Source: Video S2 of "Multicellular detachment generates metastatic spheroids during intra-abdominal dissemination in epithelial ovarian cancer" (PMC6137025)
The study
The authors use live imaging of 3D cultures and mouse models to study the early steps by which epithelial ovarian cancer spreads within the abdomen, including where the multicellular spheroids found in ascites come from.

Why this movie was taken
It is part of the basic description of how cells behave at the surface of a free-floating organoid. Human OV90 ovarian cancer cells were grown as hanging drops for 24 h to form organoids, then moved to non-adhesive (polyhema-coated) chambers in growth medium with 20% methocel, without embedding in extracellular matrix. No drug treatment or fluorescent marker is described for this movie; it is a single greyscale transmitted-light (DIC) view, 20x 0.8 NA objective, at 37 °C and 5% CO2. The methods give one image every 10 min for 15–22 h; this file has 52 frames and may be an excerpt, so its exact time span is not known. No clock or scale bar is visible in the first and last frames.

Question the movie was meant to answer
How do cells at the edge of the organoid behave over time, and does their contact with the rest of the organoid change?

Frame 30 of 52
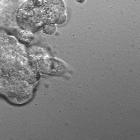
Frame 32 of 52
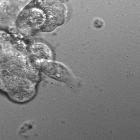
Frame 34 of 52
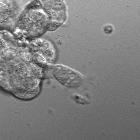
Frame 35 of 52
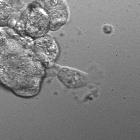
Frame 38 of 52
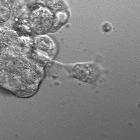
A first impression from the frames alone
An edge cell turns from a rounded, blunt shape to a protrusive spindle, stretches a long tether and leaves alone. Seen: the cell is rounded and broadly joined to the mass through frame 28. It has a tapered, forked front by frame 30, a thin base at 33-34, and a long straight tether at 37-43. A gap shows at 44, and the cell is free by 46. The main mass hardly moves over the later steps, so rolling does not explain the separation. Inference: the cell pulls itself out by traction rather than being dropped when its junction weakens. That differs from passive shedding and from rounding followed by loss of contact. The order is clear, but causation is not, because junction weakening before frame 28 would be invisible in DIC. This is one cell in one organoid.

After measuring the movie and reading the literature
A tumour cell crawls out, trailing a tether
In one movie, one ovarian cancer cell at the edge of a cell clump grows a forked front, moves away while trailing a thin thread and comes free; it looks more like crawling than being dropped, but the cause was not tested and the other single-cell examples shown do not do this.

What cannot be settled comes first. This is one cell in one organoid, and the cause of its release is untested: DIC shows neither junctions nor forces, and there is no focus series. A search for a fixed floor texture in the image plane was negative.

The observation itself is confirmed. The edge cell is round in frames 24-27, shows a faint veil at 27-28, a spike at 29 and a forked front at 30. Its base narrows at 33-35. A stalk lengthens from about 10 px at 36 to 29 px at 43, about 1.4 final cell diameters, above an empty-field null on average but at noise level in its weakest stretch at 41. By eye a gap is present at 44 and the cell is free at 45. It rounds up at 48, after release.

Rolling does not explain the later part: from 37 the clump moves about 1 px per frame while the cell gains about 16 px of separation by 43. It remains possible for the onset, when the clump still moved up to 5.4 px per frame.

Did the cell pull itself out? Protrusion is seen before base thinning, the cell is spread, and one front tip held within 1 px for three frames while the body moved toward it. In Video S1 one foot of the lead cell held its place until the cell rounded. These favour anchored crawling. Against it, the chamber was polyhema-coated, the second tip was inconclusive and a debris particle stayed equally still. Traction breaking the junction, and a loosened junction letting the cell walk off, remain indistinguishable. The interpretation is partly supported.

It is not shown to be general. Of four single-cell examples in the paper, only this one protrudes: S3 and S5 cells are round with caspase signal, and the Fig. S2 cell is round. S4 and S6 clusters show no such front in sampled frames.

The source already shows the event: Fig. 1c's top row is this cell with its stalk arrowed, and the text reports stalks. It makes no protrusion or traction claim. By eye the first four panels match frames 27, 29, 35 and 37, giving 260, 280, 340 and 360 min at 10 min per frame: the printed labels, but one panel later. The stalk-to-free step would then be about 80 min, not 20 (inference).

Force-driven escape from ovarian spheroids is known on fibronectin gels (PMC5940803) and in collagen (PMC3938721). What is left is a caution that some release in this assay may be crawling.

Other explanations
1. Junction loosened first, then ordinary crawling: about 45% as the cause of release; compatible with crawling, so it is not additive with the 60%. For: base narrows over many frames. Against: nothing visible precedes the veil, but DIC cannot show cadherin. Untested.
2. Rotation brings an existing process into view: about 15%, for the onset only. For: mass steps up to 5.4 px and weak matches in 28-36; a blunt finger at frames 1-5. Against: elongation continues at 37-43 with a still mass.
3. Passive drift, flow or settling of a released cell drawing out a membrane tether: about 20%. For: debris drifts in several frames; still debris at 45-49 shows that stillness alone is weak evidence. Against: spread forked shape, and body moving toward a held tip.
4. Mitosis or death: rounding at 48 follows release at 44-45, so it does not explain it. No caspase dye here, so fate is untested.
5. Splice or repeated frame: no repeats, frame differences stay between 7 and 15; not supported.

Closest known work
Nearest: PMC6137025 (source, opened): the same cell and its stalk are shown; no traction or protrusion claim.
PMC5940803 (opened, passages): SKOV3 ovarian spheroids on fibronectin gels disaggregate through ROCK, actomyosin and FAK, more on stiff gels. Same: substrate-based force takes cells out of a clump. Differs: adhesive gel, other line, spread area, no tether.
PMC3938721 (opened, passages): mDia2/ROCK control single-cell egress from ES-2 spheroids into collagen, with elongated cells. Differs: matrix-embedded.
PMC9977464 (opened, passages): collective detachment model that cites the source; no tether mechanism in the passages read.
PMC11078555 (abstract only): contractility modes and escape from breast and cervical spheroids into matrix.
Left as new: only the suggestion that a release in a nominally non-adhesive assay was anchored crawling.

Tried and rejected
Correction: the first S1 'foot' tracks were placed on wrong coordinates and are withdrawn; a check repeated them on detected dark blobs. Only blob 1 is a clear foot; blob 2 is ambiguous (offsets up to 12 px) and most other blobs were not trackable. Earlier by-eye claim that both S2 tips stayed fixed for 4-5 frames is narrowed to the upper tip, 3 frames. Automatic segmentation merged cell and mass until 46, so it was not used. A straight-line tether profile missed the bent tether and was replaced by a check. Floor texture was sought in S2 and not found, though the same test finds it in S1. Other movies were viewed as sampled frames only.

